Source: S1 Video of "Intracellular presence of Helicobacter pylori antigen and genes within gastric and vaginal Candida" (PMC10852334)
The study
The authors isolate Candida yeasts from vaginal discharge of pregnant women, and from vaginal discharge and gastric mucosa biopsies of female patients with gastric disease. They ask whether the bacterium Helicobacter pylori can be present inside the yeast cells, using PCR, light, fluorescence and electron microscopy, antibody labelling and a urease test.

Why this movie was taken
It is part of the direct light-microscope examination of the isolates. Colonies from primary culture were placed in 10 µL of 0.9% saline under a coverslip and viewed with a 100× oil immersion objective and camera. The movie is a single panel in transmitted light; no stain or fluorescent marker is described for this examination, so colours report no marker. The round to oval cells are Candida from a clinical specimen; the species, donor and body site of this isolate are not stated. No clock or scale bar is visible in the frames supplied; the frame interval is not given. Candida cells are about 3–8 µm across according to the paper.

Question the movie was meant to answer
What can be seen inside living Candida cells, including their vacuoles, and how do the contents behave over time?

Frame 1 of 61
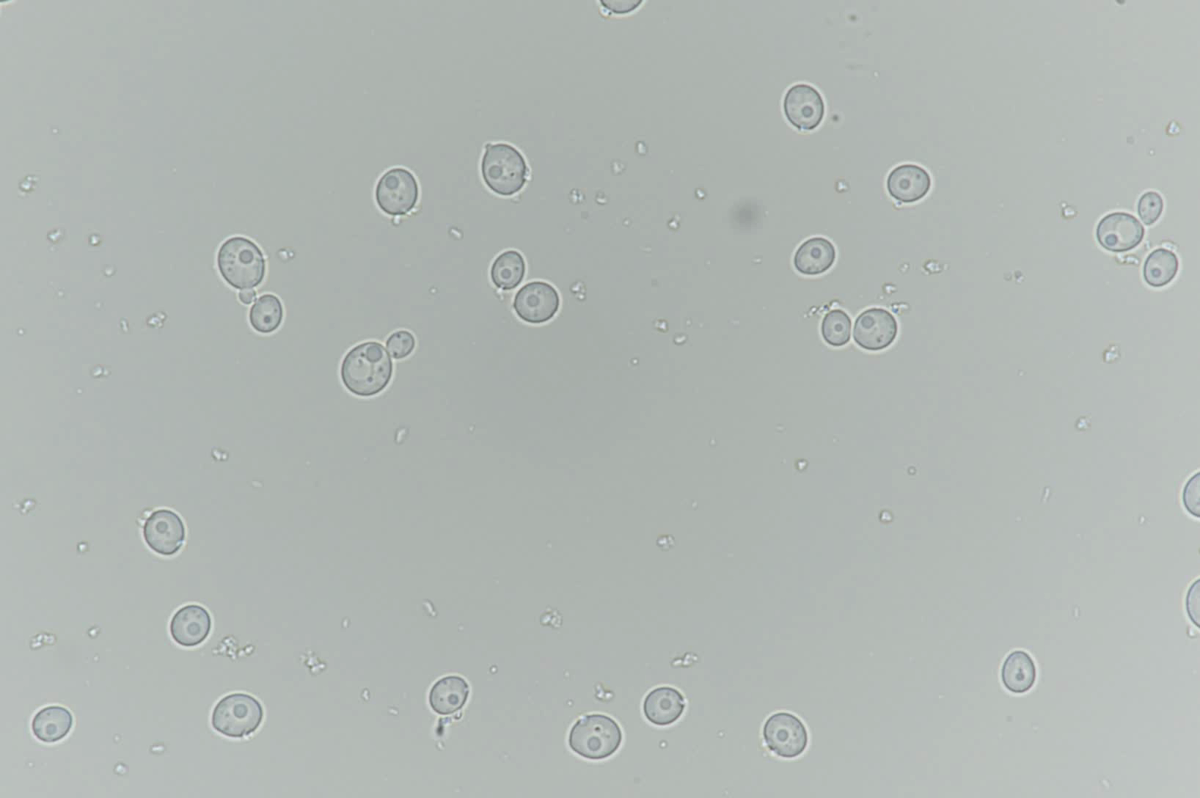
These are living Candida yeasts, each a walled cell that grows by budding: the mother pushes out a daughter through a narrow neck and passes it a nucleus and a portion of vacuole. The vacuole is an acidic, membrane-bound compartment that stores ions and amino acids, digests worn-out material and adjusts its volume to osmotic conditions. In saline, without nutrients, growth should slow, while particles suspended in the watery vacuolar sap can still jiggle by Brownian motion. The movie asks what lies inside these compartments and whether it moves.

At the start the cells are round to oval and intact, all in yeast form with no hyphae visible. Several are paired with smaller cells, and one large cell bears a small bud touching another cell, so this population was probably dividing recently. Most cells hold one smooth, round body, probably the vacuole, although without a stain a nucleus or large inclusion is not excluded. Smaller dark granules accompany it, plausibly lipid droplets or polyphosphate bodies. Bacterium-sized particles, single or clumped, lie between the cells and against some walls; they could be bacteria or debris. A still frame shows neither motion nor identity, so nothing here demonstrates bacteria inside the yeast.

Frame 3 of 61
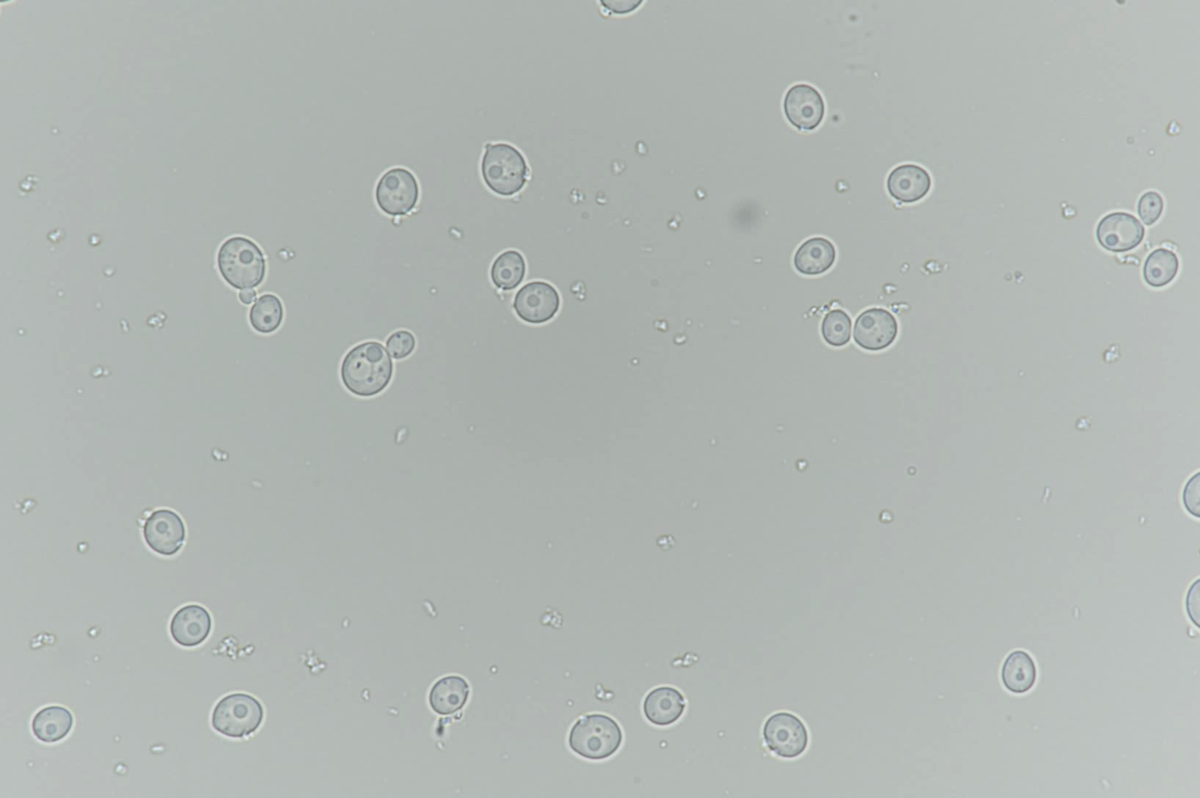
A small body inside the large budded mother cell is moving while the cell around it stays still, probably because Brownian motion is jostling it in watery vacuolar sap. One dark granule shifts slightly and looks more compact and darker by the end of the interval, while the granules nearer the cell's edge and the smooth round body beside the bud hold their places. Tumbling or a small change in depth would explain the altered look; self-propulsion cannot be told from so few positions.

The mobile granule lies in a paler, partly outlined area separate from the smooth round body. That area may be the vacuole, so my earlier assignment of the smooth body as the vacuole is less secure, at least in this cell. Budding yeast stores polyphosphate at high concentration in its vacuole [PMC8510523], so a storage granule could plausibly jiggle there. Moving bodies in Candida vacuoles have also been read as bacteria [PMC9139145]. Movement alone decides between neither.

No bud visibly grows or separates, and the particles outside the cells hardly move, probably because they are stuck to the glass.

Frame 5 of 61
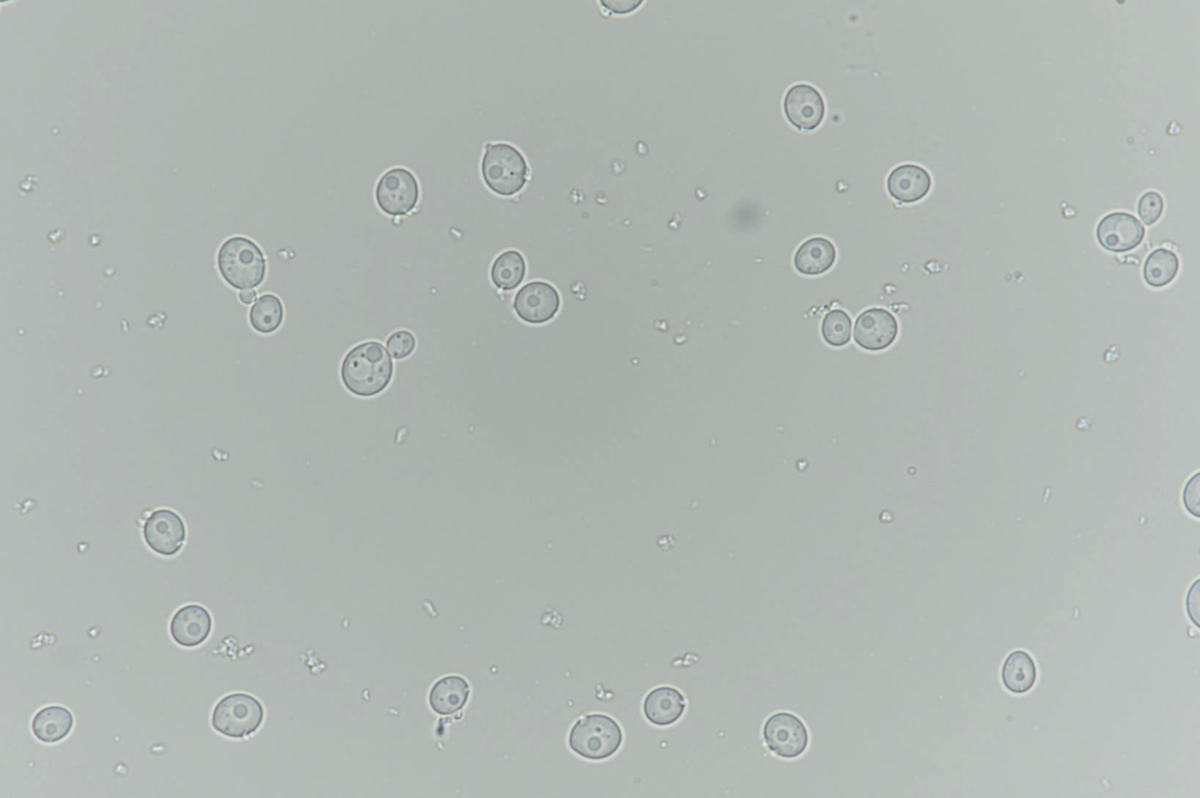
The large budded mother's granule is still moving within the cell, now drifting a fraction of its own length toward the side wall, away from the bud, and ending near the margin of the paler rounded area. The granule looks less slender than at the start of the interval, which fits a small body turning as fluid jostles it. Such short steps need no propulsion: a confined particle in vacuolar sap would wander this way, and probably be turned back at the membrane. A body lodged in cytoplasm and nudged by organelle movement is the alternative.

The neighbouring granules and the smooth round body beside the bud keep their places, so the whole cell is not being stirred. They are probably held in denser cytoplasm or anchored to membrane. The mother may not be alone: in a separate oval cell, the fainter of two small granules below the smooth round body shifts slightly and comes into clearer view, while its partner stays put. No bud visibly changes, and identity remains open: this motion distinguishes neither bacterium from polyphosphate body.

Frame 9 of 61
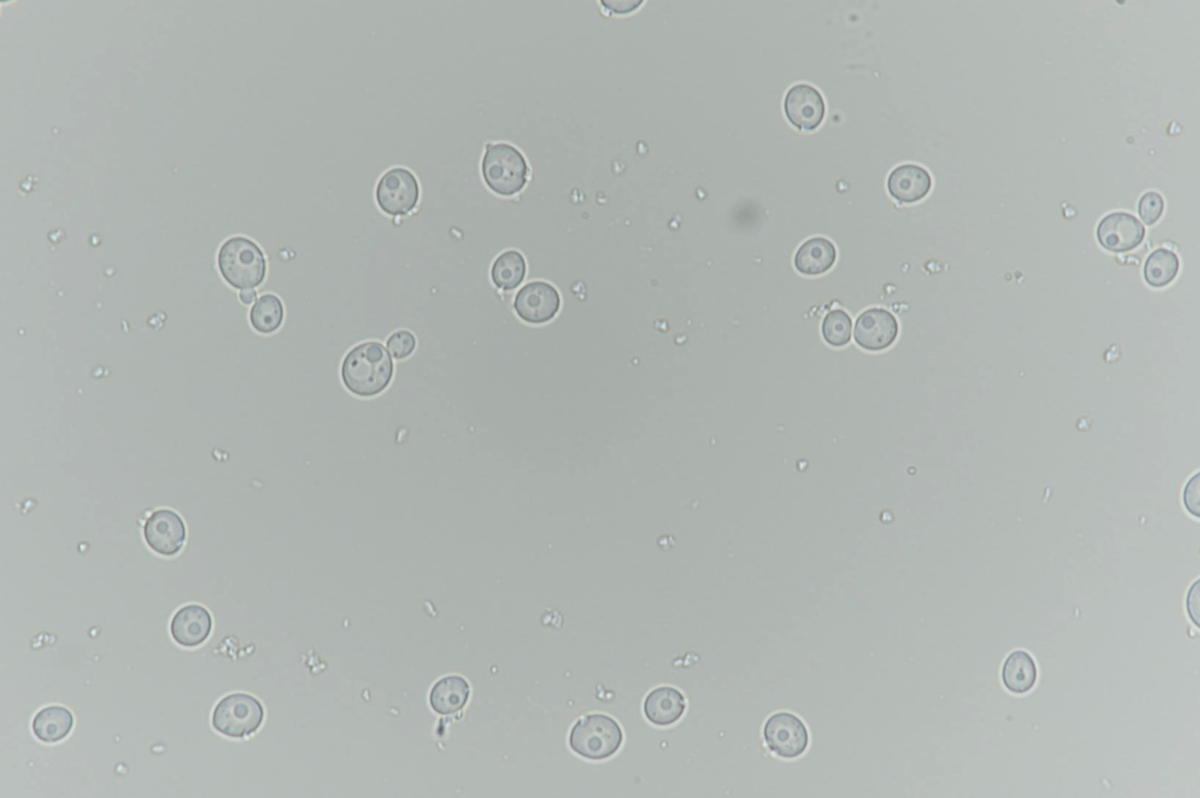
The mobile granule in the large budded mother is still jostled but going nowhere. It stays at the side of the paler rounded area away from the bud, shifting by less than its own length and looking more compact in some frames and more elongated in others. A particle held in by the vacuolar membrane would behave this way, and so would one loosely stuck to that membrane and rocking in place. Its drift toward the side wall has not continued, so sustained directed travel, by swimming or by cytoskeletal transport, gains no support, though neither is excluded over so few frames.

The granules around the paler area and the smooth round body beside the bud stay in place, consistent with denser cytoplasm outside a fluid compartment. Granules look fainter in several cells at the end, but the whole image softens too, so this is no sign of dissolution. No bud visibly enlarges, as expected if this interval is short compared with growth.

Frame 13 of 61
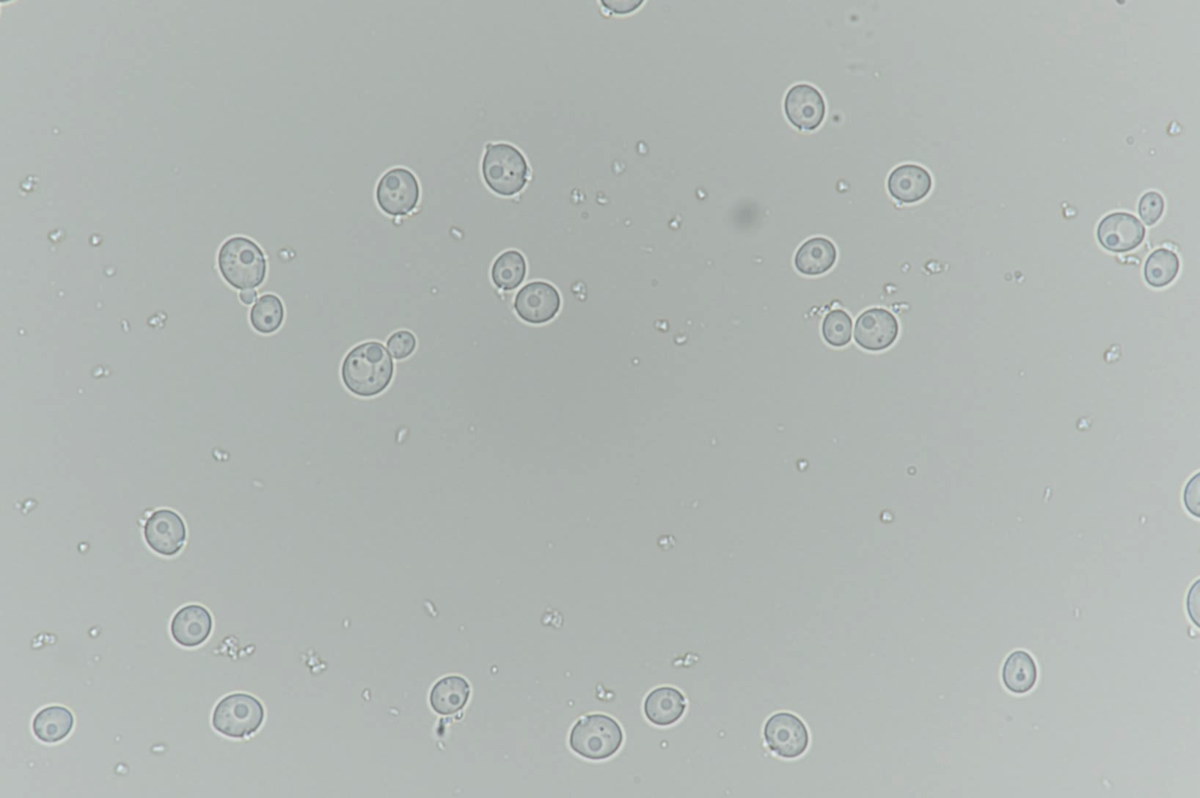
The mobile granule in the large budded mother remains confined to one side of the paler rounded area, where it rocks or turns without travelling. Its centre stays nearly fixed relative to the cell wall while its outline alternates between compact and slightly drawn out, as a small irregular body would look if thermal jostling kept turning it or tilting it through the focal plane.

Because it has not returned across the pale area since its early drift, a loose tether to the vacuolar membrane, or trapping in a pocket of cytoplasm beside it, now seems somewhat more likely than free wandering in the sap. The unknown frame interval limits this: a free particle may simply not have had time to cross.

A second inclusion changes in the bud itself. The bud's granule nearest the neck, dark until recently, fades almost into the background, while the granule on the bud's far side stays dark. It has probably slipped out of the focal plane, since the mother's granules stay distinct, although breakdown cannot be excluded. The smooth round body and the mother's other granules stay put, so nothing stirs the whole cell.

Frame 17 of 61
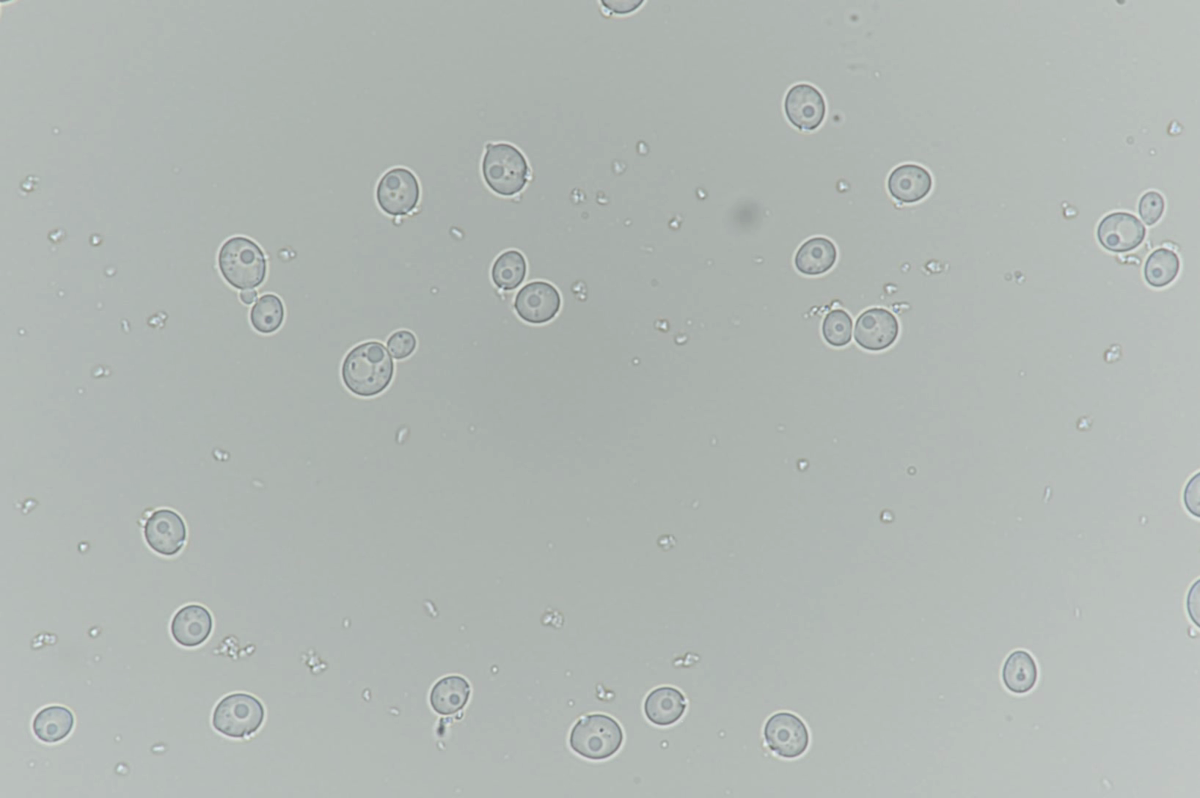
The yeast cells are at rest as a whole over this interval, but the mobile granule in the large budded mother both turns and shifts. It first becomes very dark and compact, then slim, pale and nearly upright, and its centre slides along the side wall, away from the bud end, by a little less than its own width. It stays on the same side of the paler area, so it is still confined, but a tight pocket fits this sliding less well than a weak contact or the edge of a fluid compartment. No bud grows or separates, and no cell visibly swells or shrinks, so there is no sign of a strong osmotic response to the saline.

An isolated egg-shaped cell offers a useful contrast. Its small dark granule sits against a smooth round body, and the two keep the same arrangement throughout, so this granule is probably attached or held in dense cytoplasm. Even the smallest particles outside the cells stay put, so they are probably stuck to the glass, and none shows swimming here. The mobile granule's paling is its own, because the fixed granules do not fade with it.

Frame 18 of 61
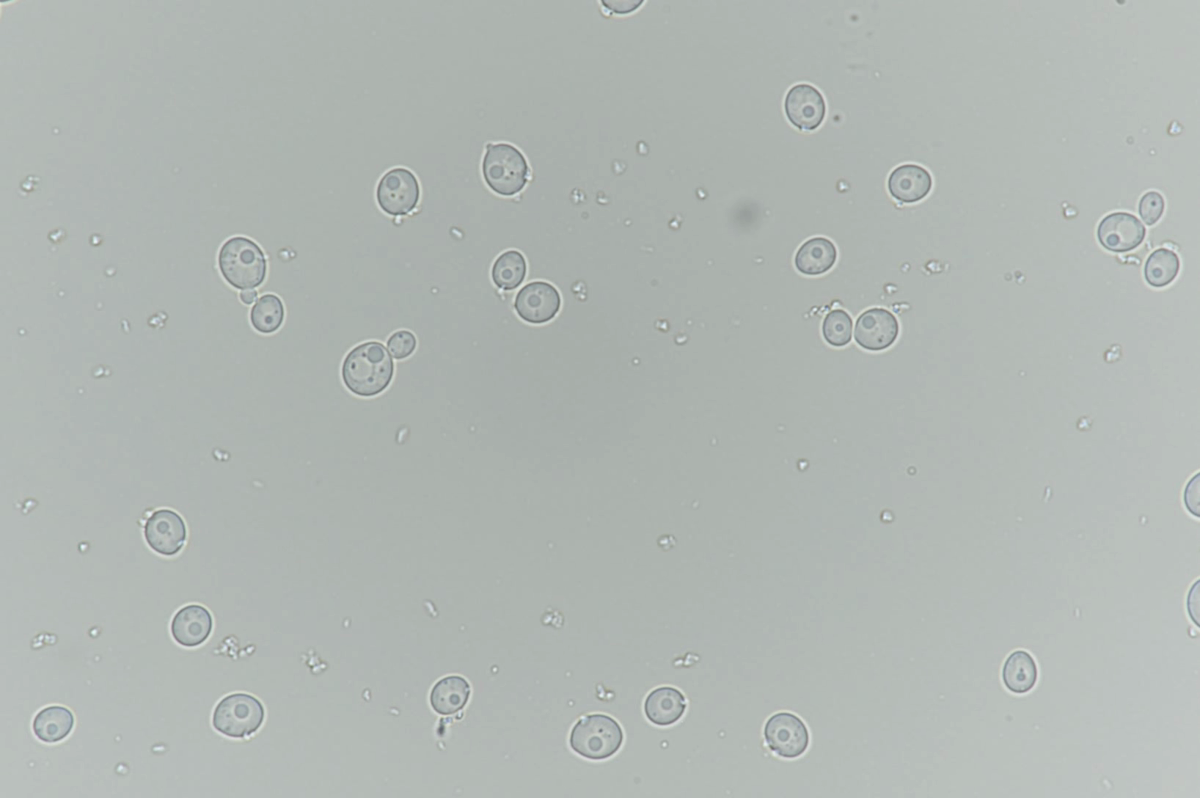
The yeasts remain at rest, and over this single step nothing inside them clearly travels. In the larger cell of a touching pair, the dark granules lie near the wall, well away from the smooth round body, and both keep their places. The egg-shaped cell likewise keeps its granule against its own round body. Such stillness suggests these granules sit in dense cytoplasm or are attached to a membrane, although one short step could also miss slow movement.

In the large budded mother, the mobile granule stays at the same spot on its side of the paler area but becomes darker and shorter, still nearly upright. The fixed granules do not darken with it, so it has probably tilted or risen a little toward focus. The buds and cell outlines are unchanged. This neither strengthens nor weakens the case for a tether, and the granule's identity stays open.

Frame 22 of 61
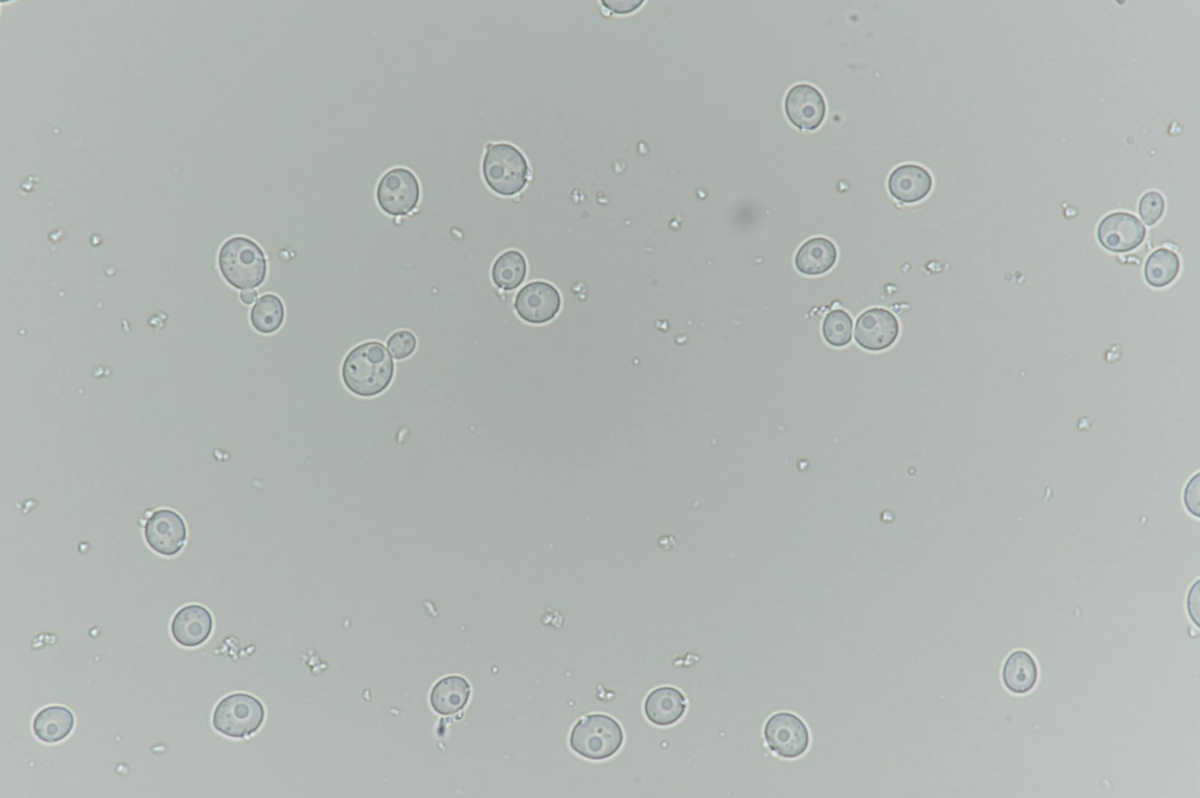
The mobile granule in the large budded mother is turning in place. It starts short and nearly upright, becomes compact, and ends drawn out and slanted, while its centre stays on the same side of the paler area. Because the slanted, elongated outline lasts over the final two frames, a real change in orientation is more likely than flicker, though tilting through the focal plane probably contributes.

Turning without travel argues against a body firmly embedded in stiff cytoplasm. A loose, single-point contact with the vacuolar membrane, or a small fluid pocket, would let thermal jostling rotate it while limiting its drift. The outline also suggests an elongated or two-lobed body. A short rod would fit, but so would two joined polyphosphate granules, so shape does not settle its identity.

The mother's neighbouring granules, smooth round body and bud outline hold their places. In the separate oval cell, one of the two small granules drops away from the smooth round body by about its own width in one step, beside a partner that stays fixed. Jostled inclusions therefore occur in more than one yeast.

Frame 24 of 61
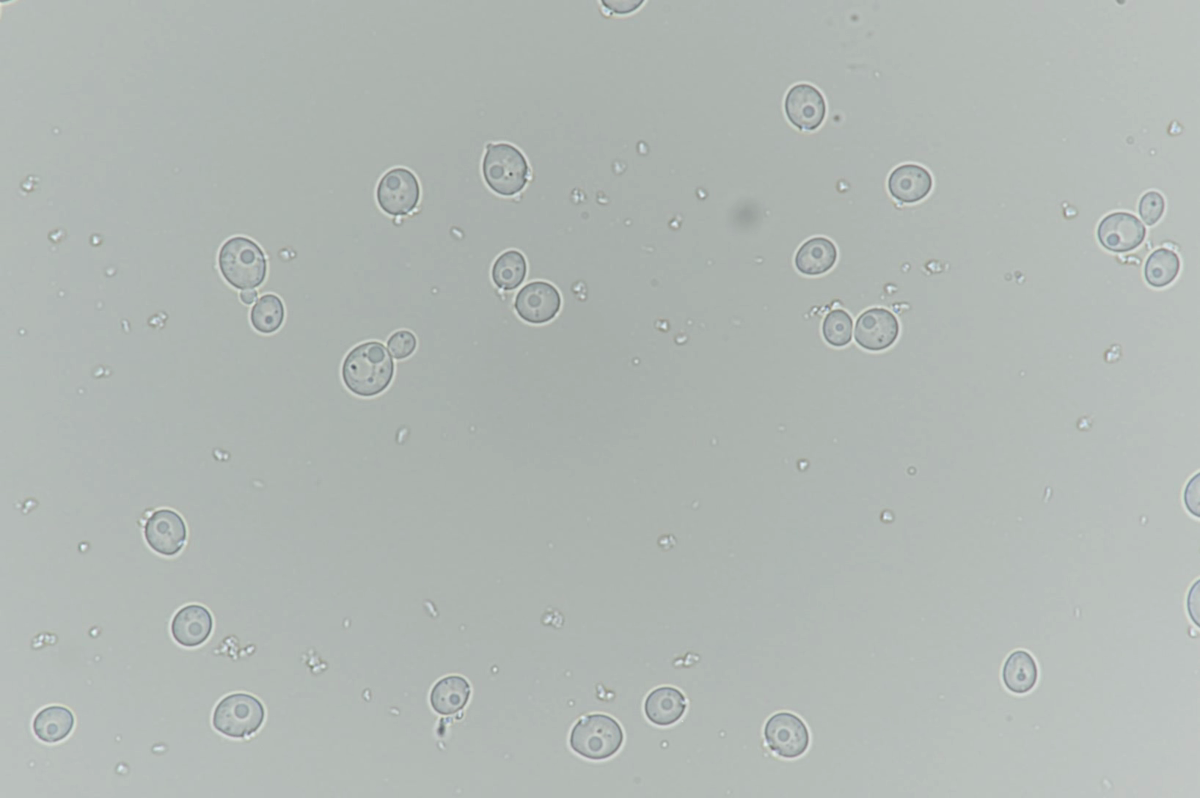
The large budded mother's granule still turns or tilts without leaving its place. The slanted, drawn-out outline it had at the start looks shorter and more compact by the end, while its position beside the paler area barely changes. The earlier slant was therefore a passing orientation rather than a lasting one, as expected if thermal jostling keeps reorienting a small body held by a loose contact or a tight fluid pocket. A slight shift in depth could give the same change, so rotation is probable rather than proven.

The touching pair again provides a still comparison: the larger cell's dark granules stay near its wall, apart from the smooth round body, which suggests attachment or dense cytoplasm around them. No bud grows or separates, and particles outside the cells stay put. Nothing here shows swimming, and the mobile body's identity remains open.

